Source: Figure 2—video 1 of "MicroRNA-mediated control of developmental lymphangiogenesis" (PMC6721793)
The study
The authors block or add mir-204 in zebrafish embryos and image blood and lymphatic vessels in the trunk. mir-204 is a microRNA enriched in lymphatic endothelial cells.

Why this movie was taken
To compare early vessel development in living wild-type embryos (top) and embryos injected with pan-204 morpholino, which blocks mature mir-204 (bottom, "mir204 Morphant"). Embryos are Tg(mrc1a:eGFP); Tg(kdrl:mCherry), which marks lymphatic (eGFP), arterial (mCherry) and venous (both) endothelium. Here vessels are grey, with pseudocolour added by the authors: venous secondary sprouts green, lymphatic secondary sprouts magenta, parachordal line cyan. Secondary sprouts come from the cardinal vein; the parachordal line is a transient lymphatic progenitor structure along the horizontal myoseptum. The yellow box on the drawing marks the mid-trunk region filmed. Spinning disk confocal, 32–50 hours post-fertilization; methods give one stack every 8 min. No clock or scale bar is visible in the two frames checked; some frames repeat.

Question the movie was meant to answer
How do secondary sprouts behave over time in the trunk, and does this differ between wild type and morphant?

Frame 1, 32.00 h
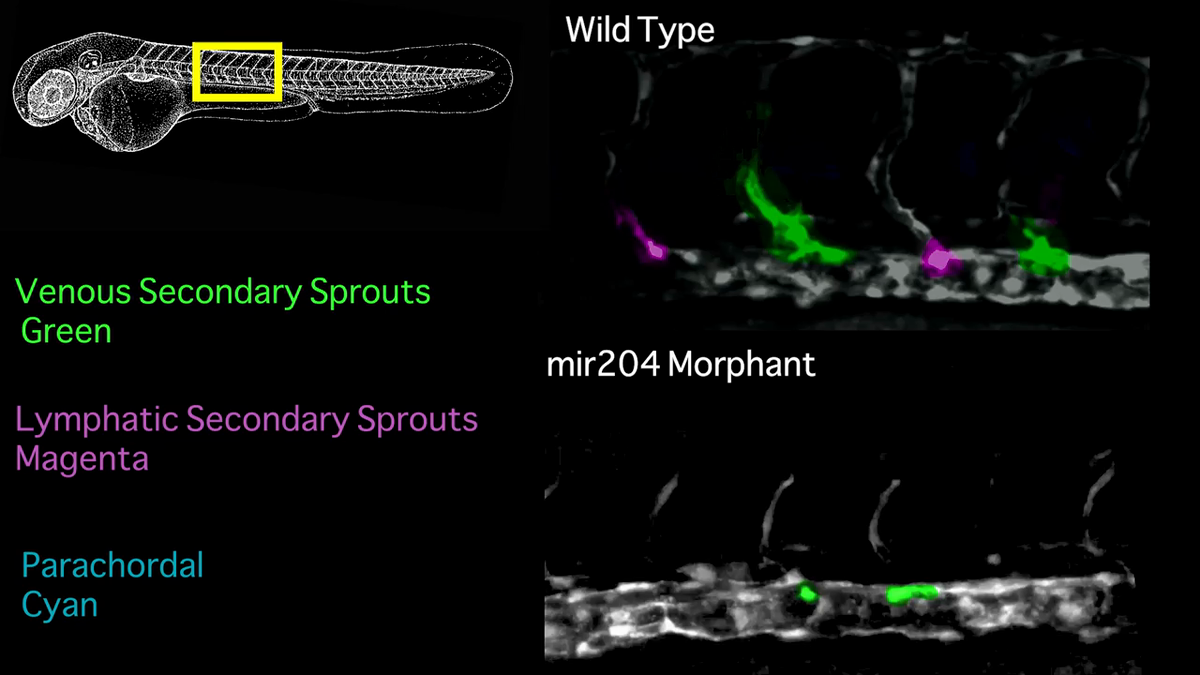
The zebrafish trunk is about to build its veins and first lymphatics from one source, the cardinal vein. Intersegmental vessels rise from the axial vessels between the somites and join a dorsal longitudinal vessel. In other work, Vegfc signalling through Flt4 drives a second wave of sprouts from the vein. Some connect to intersegmental arteries and convert them to veins, while others, often Prox1-positive, migrate to the horizontal myoseptum as the parachordal line, whose cells later form the trunk lymphatics. The experiment asks whether losing mature mir-204 disturbs this wave.

In the wild type, secondary sprouting has begun: one venous sprout reaches well dorsally, another is just emerging, one lymphatic sprout extends a short process, and another is still compact at the vein's dorsal wall. In the morphant, the two traced venous cells still lie within the vein, and no lymphatic sprout is marked. Neither embryo has a parachordal line. The authors presumably assigned these identities from later behaviour, since the cells' shapes alone don't reveal their fate.

The morphant's intersegmental vessels show only as short segments, without a clear dorsal vessel. That could mean general developmental delay, or weak signal or shallower imaging, so a specific sprouting defect isn't yet established.

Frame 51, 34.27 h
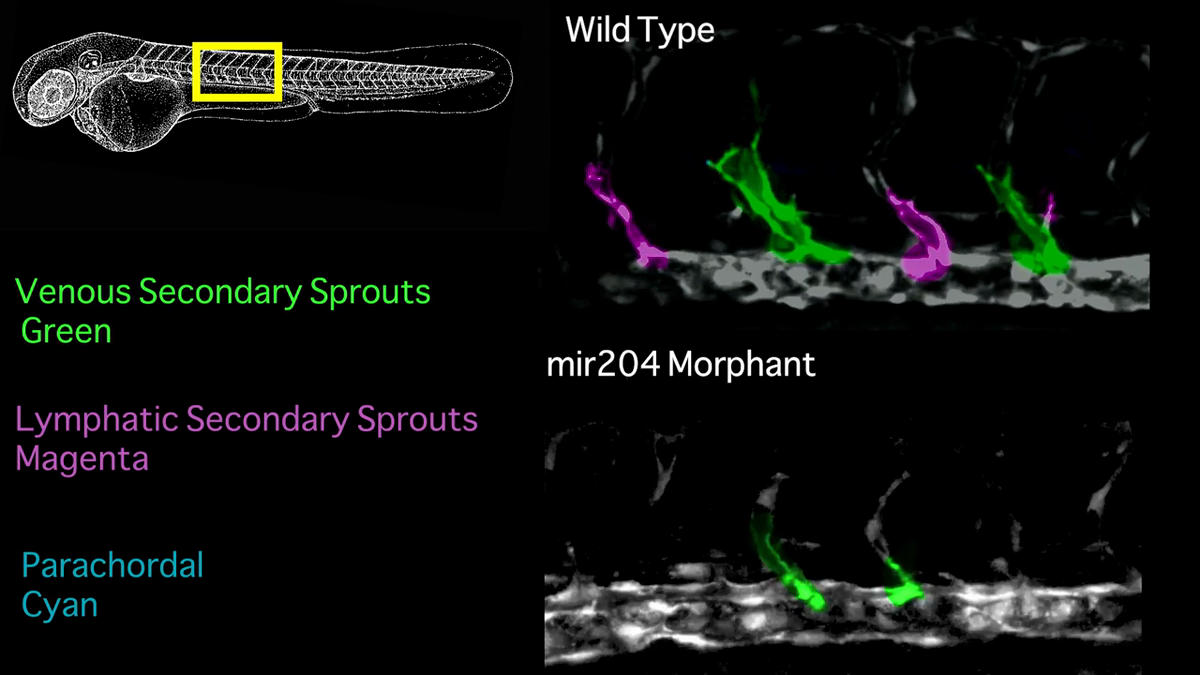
The cardinal vein is now sending endothelial cells dorsally in both embryos, but only the wild type shows the lymphatic class. In the wild type, the advanced venous sprout broadens and extends thin processes along its intersegmental vessel, while the later one lengthens from its base. One lymphatic sprout steadily elongates. The other starts stretching dorsally by about 32.5 h, alongside an intersegmental vessel, and a small additional lymphatic process appears beside the later venous sprout. By 34.27 h the advanced venous sprout's side tip, at the level of the horizontal myoseptum, is marked as parachordal, the first hint of cells turning off the dorsal path.

In the morphant, one venous cell is already leaving the vein by about 32.5 h, and its traced domain then extends up the adjacent intersegmental vessel. The second stays in the wall until about 34 h, then reaches the neighbouring vessel's base. Venous cells can therefore still exit and contact arteries after mir-204 loss, probably still responding to Vegfc–Flt4 cues. Contact alone doesn't show venous conversion.

Dorsal intersegmental segments are becoming visible in the morphant, so delay or weak signal remains plausible. The missing lymphatic sprouts could still be late.

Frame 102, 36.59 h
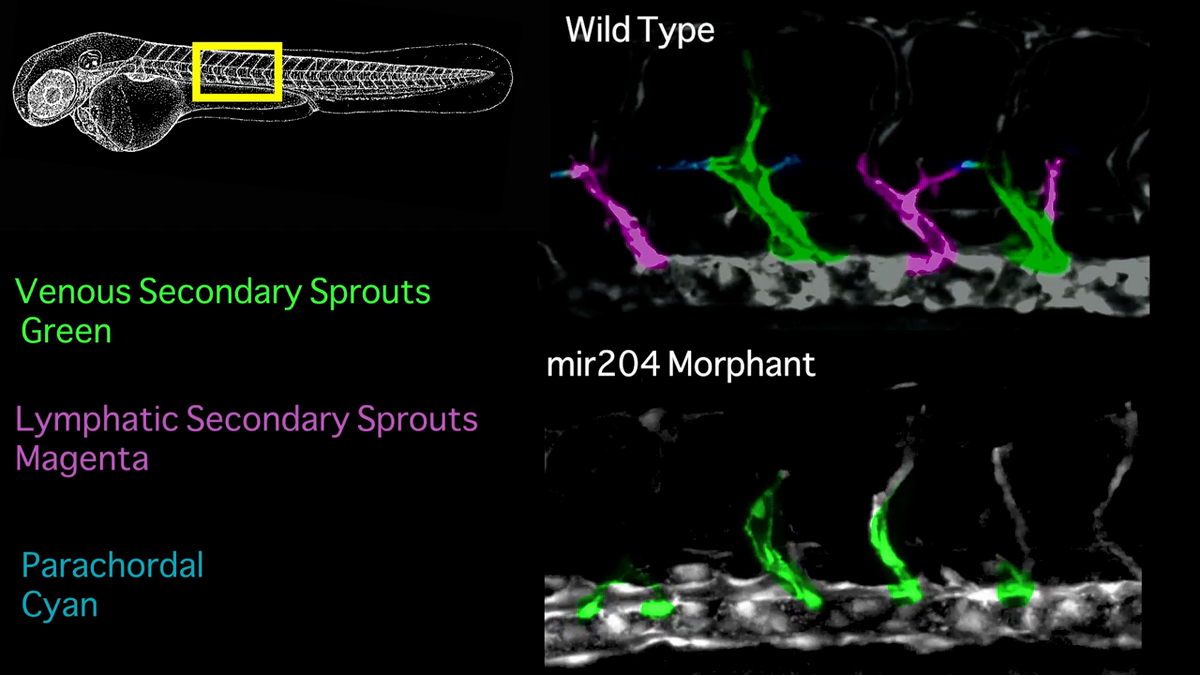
The wild-type trunk is starting its parachordal line, as endothelial cells that climbed from the vein switch to migrating along the horizontal myoseptum. The advanced venous sprout's parachordal tip lengthens from about 34.6 h, and an opposite arm follows by about 35.5 h. By about 35.8 h the first lymphatic sprout also extends a parachordal tip, and the other lymphatic sprout forks at the same level, its branch ending in one by 36.2 h. Meanwhile the advanced sprout's main body climbs its intersegmental vessel above the myoseptum from about 36 h. One sprout can therefore apparently supply both vein and parachordal line, fitting other work on bipotential precursors that divide unequally in Prox1 in the vein (PMC8205915). The common turning level suggests local guidance, probably Cxcl12a from the myoseptum and Netrin1a–Dcc along motor axons.

In the morphant, the first venous domain fills out and the second climbs its intersegmental vessel. By 36.2 h three new venous cells are marked at the vein, yet no lymphatic sprout or parachordal process appears. Its venous sprouting is now beyond the wild type's at 32 h, when lymphatic sprouts already existed, which weakens simple delay but cannot exclude it.

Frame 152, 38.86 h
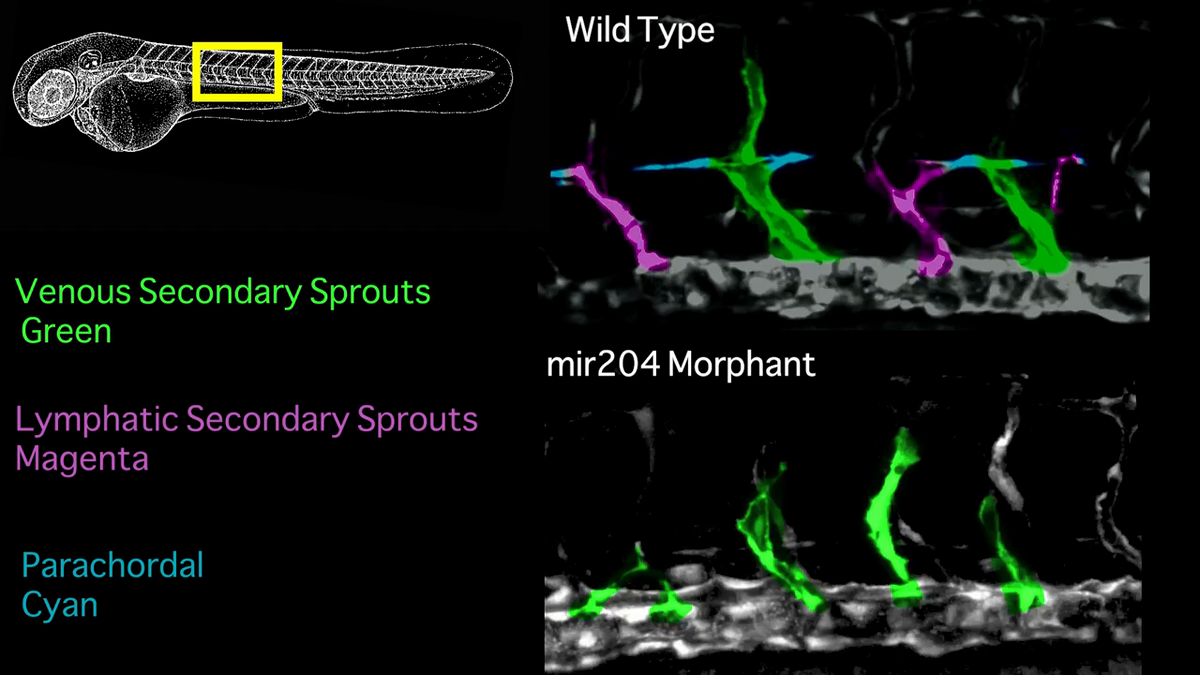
The wild-type trunk is turning separate parachordal tips into a longer lymphatic progenitor line while its advanced venous sprout climbs most of the way to the dorsal vessel; the morphant keeps building venous connections only. The wild-type parachordal arms lengthen and thicken along the myoseptum, and the segment between the forked lymphatic sprout and later venous sprout now extends past that vein. The thin lymphatic process beside it bends over at this level and gains a parachordal tip by about 38.5 h.

In the morphant, the second venous domain thickens and climbs most of its intersegmental vessel. A third sprout rises from the vein after about 37.4 h, and the lower part of the neighbouring intersegmental vessel has faded. A thin strand beside the second sprout, visible down to the vein by about 37.9 h, comes and goes in its lower part. These could be arterial roots beginning to regress during venous conversion, but the flicker points to focus or weak signal, and flow isn't shown. Two further venous cells send processes that converge dorsally. With five venous sprouts and still no parachordal line, general delay becomes a weaker explanation for the missing lymphatic class.

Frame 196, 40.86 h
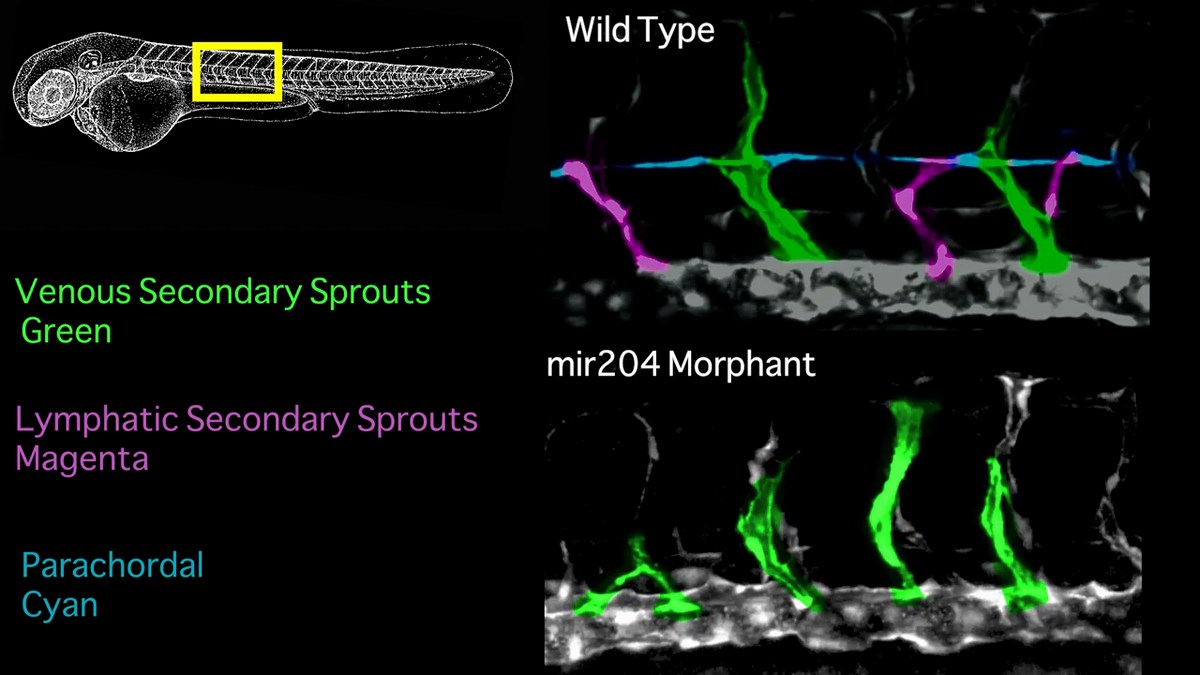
The wild-type trunk is joining its parachordal pieces into an almost continuous line of lymphatic progenitors. Cells from neighbouring sprouts extend toward each other along the myoseptum, and by 40.86 h a thin strand bridges the advanced venous sprout and the forked lymphatic sprout. A gap remains near the first lymphatic sprout, whose stalk thins, probably as its cells move into the line. The later venous sprout also grows dorsally beyond the line, and the advanced one nears the dorsal vessel, so vein and lymphatic building proceed together.

In the morphant, the second venous sprout widens and reaches the dorsal vessel level by about 40.2 h, close to when the wild type's advanced vein approaches it. The third meets its intersegmental vessel by about 39.4 h, while that vessel's lower strand reappears blunt-ended, so its earlier fading was partly focus or weak signal. The strand beside the second again loses its lower part, which hints at arterial root regression but could be more of the same flicker. The converging venous processes now form an arch with a short dorsal tip. Venous building thus looks well preserved and roughly on time, yet still no parachordal cells are marked.

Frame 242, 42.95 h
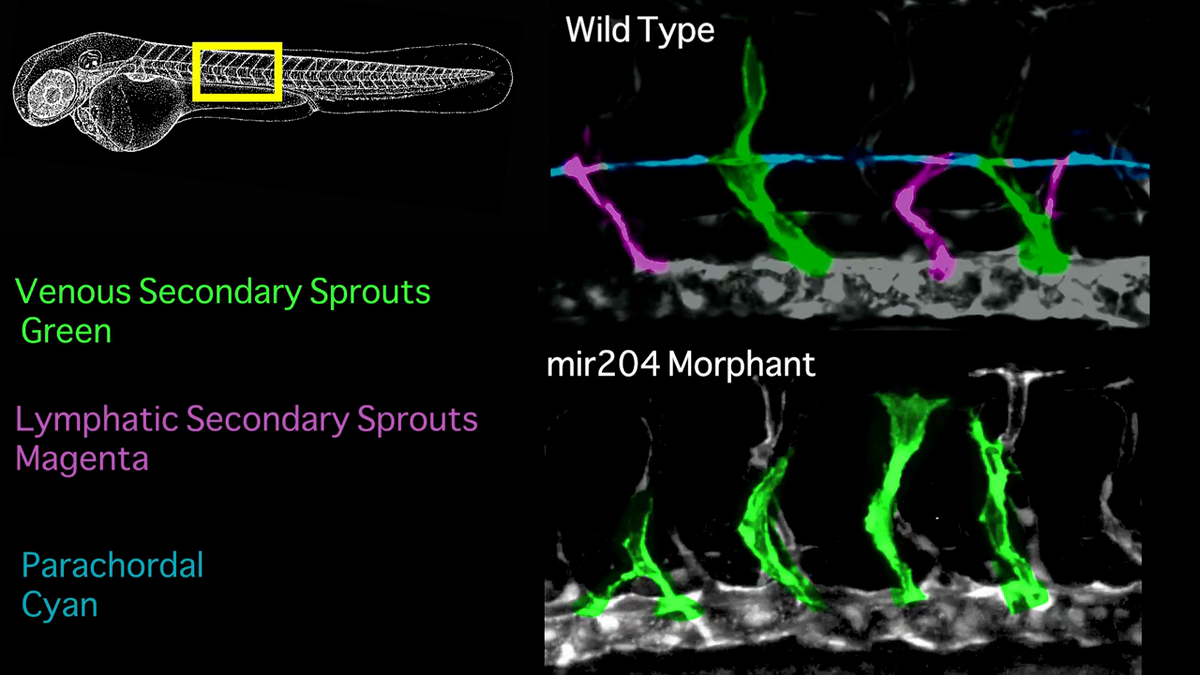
The wild-type trunk has closed the remaining gap in its parachordal line, so lymphatic progenitors now form a nearly continuous strand across these segments. Cells extending from the first lymphatic sprout and the advanced venous sprout meet along the myoseptum, first as a faint bridge at about 41.3 h that then brightens, while the first lymphatic stalk stays thin and rooted in the vein. The later venous sprout's dorsal extension dims after about 41.6 h, so its growth beyond the line may have been partly exploratory, or it has left focus.

In the morphant, venous cells keep advancing. The tallest sprout spreads sideways at dorsal vessel level, probably joining that vessel. The rightmost sprout climbs beside its intersegmental vessel after about 42.3 h, and the arch sends its tip farther dorsally. The strand beside the tall sprout reappears lower down, so arterial root regression there isn't yet shown.

Still no lymphatic sprout or parachordal cell is marked, despite vigorous migration, favouring a selective lymphatic defect. Published work identifies nfatc1 as a mir-204 target, so its excess could be responsible, but this movie doesn't test that.

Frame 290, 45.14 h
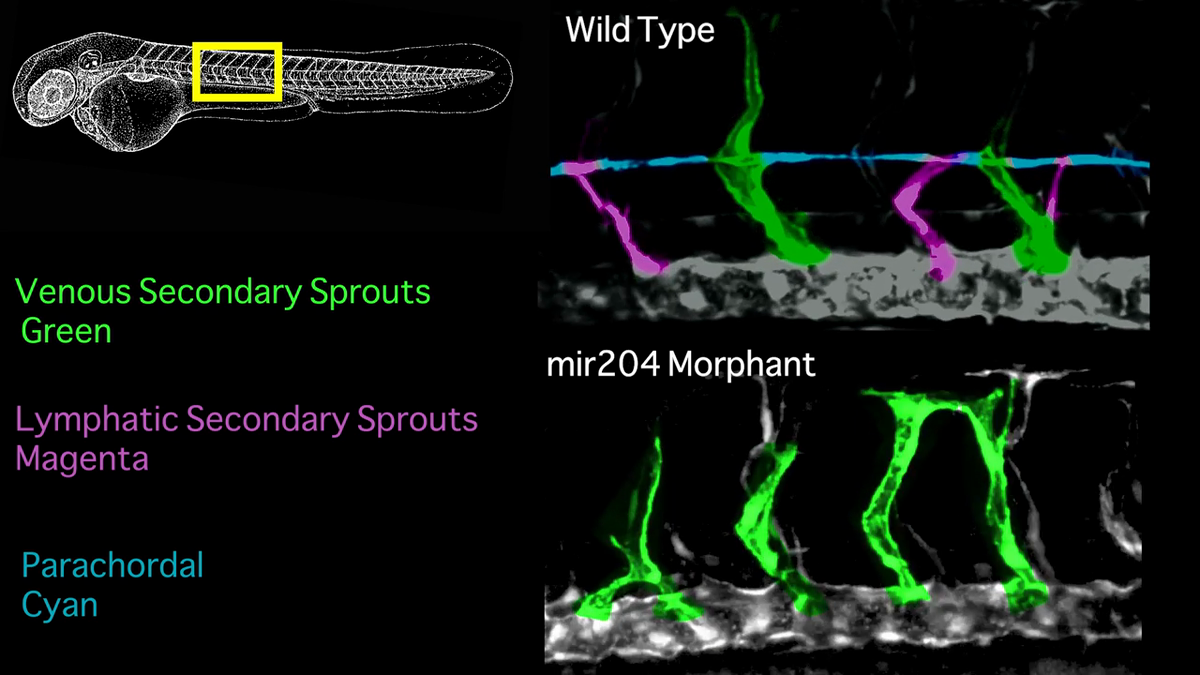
The morphant's venous cells are now connecting with one another, while the wild type holds its finished parachordal line. A process from the tallest sprout reaches toward the rightmost at dorsal vessel level by about 43.7 h, meets it by about 44 h, and the bridge then thickens. It is probably a dorsal vessel segment, either newly fused or filling with venous-labelled cells. From about 44 h both sprouts show dark interiors between brighter walls, suggesting lumens, though flow isn't shown.

The strand beside the tall sprout thins but persists. The one beside the sprout to its left slims from a rounded body to a thin, spiky thread that still runs down to the vein, and a full-length strand reappears beside the rightmost sprout after about 44.6 h. The putative arterial roots are therefore thinning at most, not yet gone. The arch's tip pauses only briefly near 44 h and keeps climbing its segment at much the same pace.

The wild type's line and its vein-rooted lymphatic stalks barely change. The morphant's venous cells can therefore apparently anastomose and perhaps lumenize, yet still no lymphatic cell is marked, further favouring a selective lymphatic defect.

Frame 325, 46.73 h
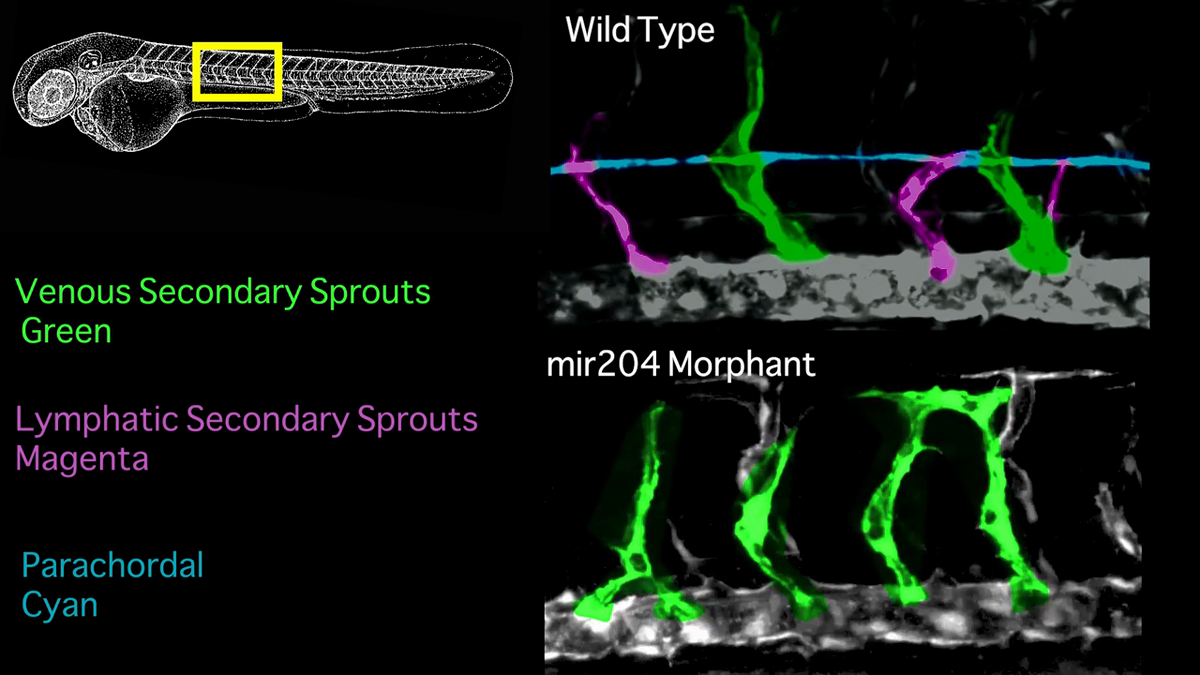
The morphant's intersegmental vessels are probably switching from arterial to venous supply. The strand beside the tallest sprout fades almost to background above the vein by about 45.9 h. The strand to its left, still joined to the vein at about 46.4 h, loses its lower part by 46.73 h. The one beside the rightmost sprout breaks in the middle from about 45.7 h, its upper part ending blindly while a short stub stays on the vein. Loss at several vessels within about an hour, while their venous partners stay robust, favours arterial root disconnection over focus drift, although such strands have flickered before.

The arch's venous stalk thickens and climbs to near dorsal vessel level, with a dark space opening where its two roots join, perhaps an early lumen or a gap between cells. The dorsal bridge also thickens. From about 46.2 h the tallest sprout extends a short side process, but it is still marked venous, not parachordal.

The wild type's line holds. The later venous sprout's dorsal extension reappears, so its earlier dimming was probably partly focus. The first lymphatic sprout's process above the line, short until now, reaches farther along the intersegmental vessel from about 45.9 h, while the forked sprout becomes patchy, perhaps as its cells thin or rearrange.

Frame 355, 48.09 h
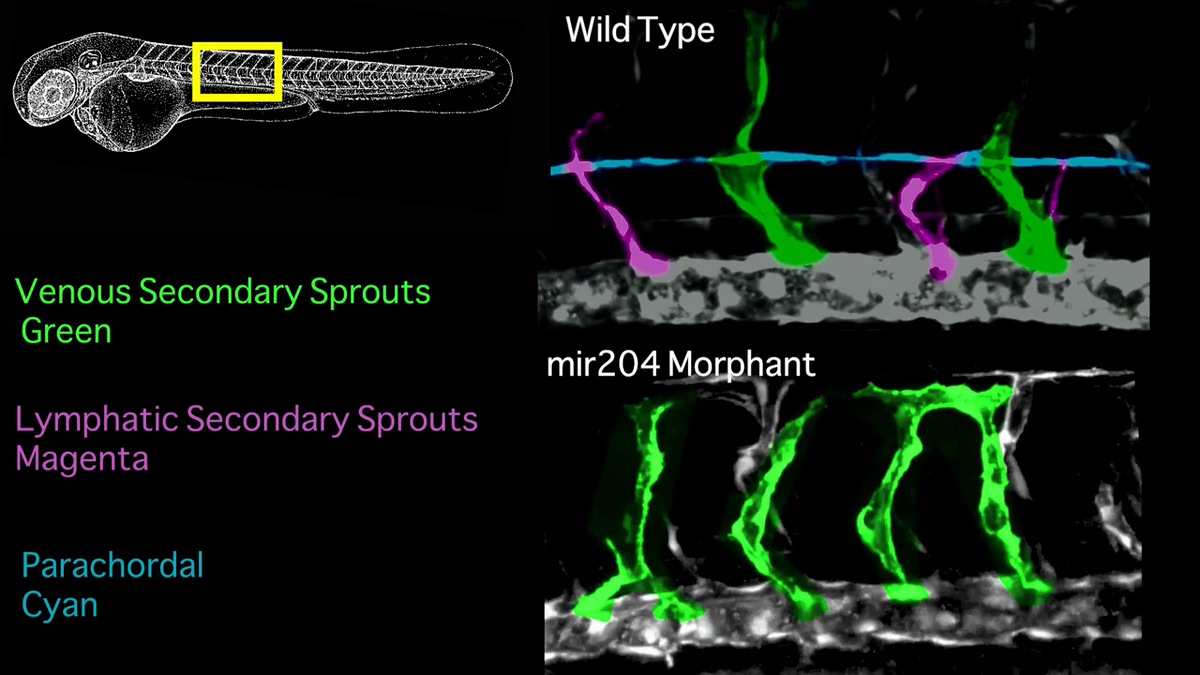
The morphant's venous sprouts are probably maturing into tubes. The sprout between the arch and the tallest one changes most: its compact body becomes two bright walls around a dark interior from about 47.6 h, and its upper end climbs to near dorsal vessel level. The tallest and rightmost sprouts show similar dark interiors, consistent with widening lumens, though the movie doesn't show flow. The climbing sprout's broad overlap with the neighbouring dorsal vessel segment narrows and then largely separates. The strand beside it is now only a short fragment detached from the vein, and a faint free-ended fragment is again visible beside the tallest sprout, so these arterial roots are probably disconnected without being fully cleared. The strand beside the arch still reaches the vein, so disconnection isn't uniform.

The tallest sprout's side process retracts by about 47.4 h, so it was probably exploratory rather than the start of a parachordal branch. The dark space where the arch's roots joined also disappears, so it was not a stable lumen.

In the wild type, the first lymphatic sprout's process above the intact parachordal line fills in as a more continuous strand. The forked sprout looks more continuous, so its patchiness was probably transient. The morphant still has no marked lymphatic cells.

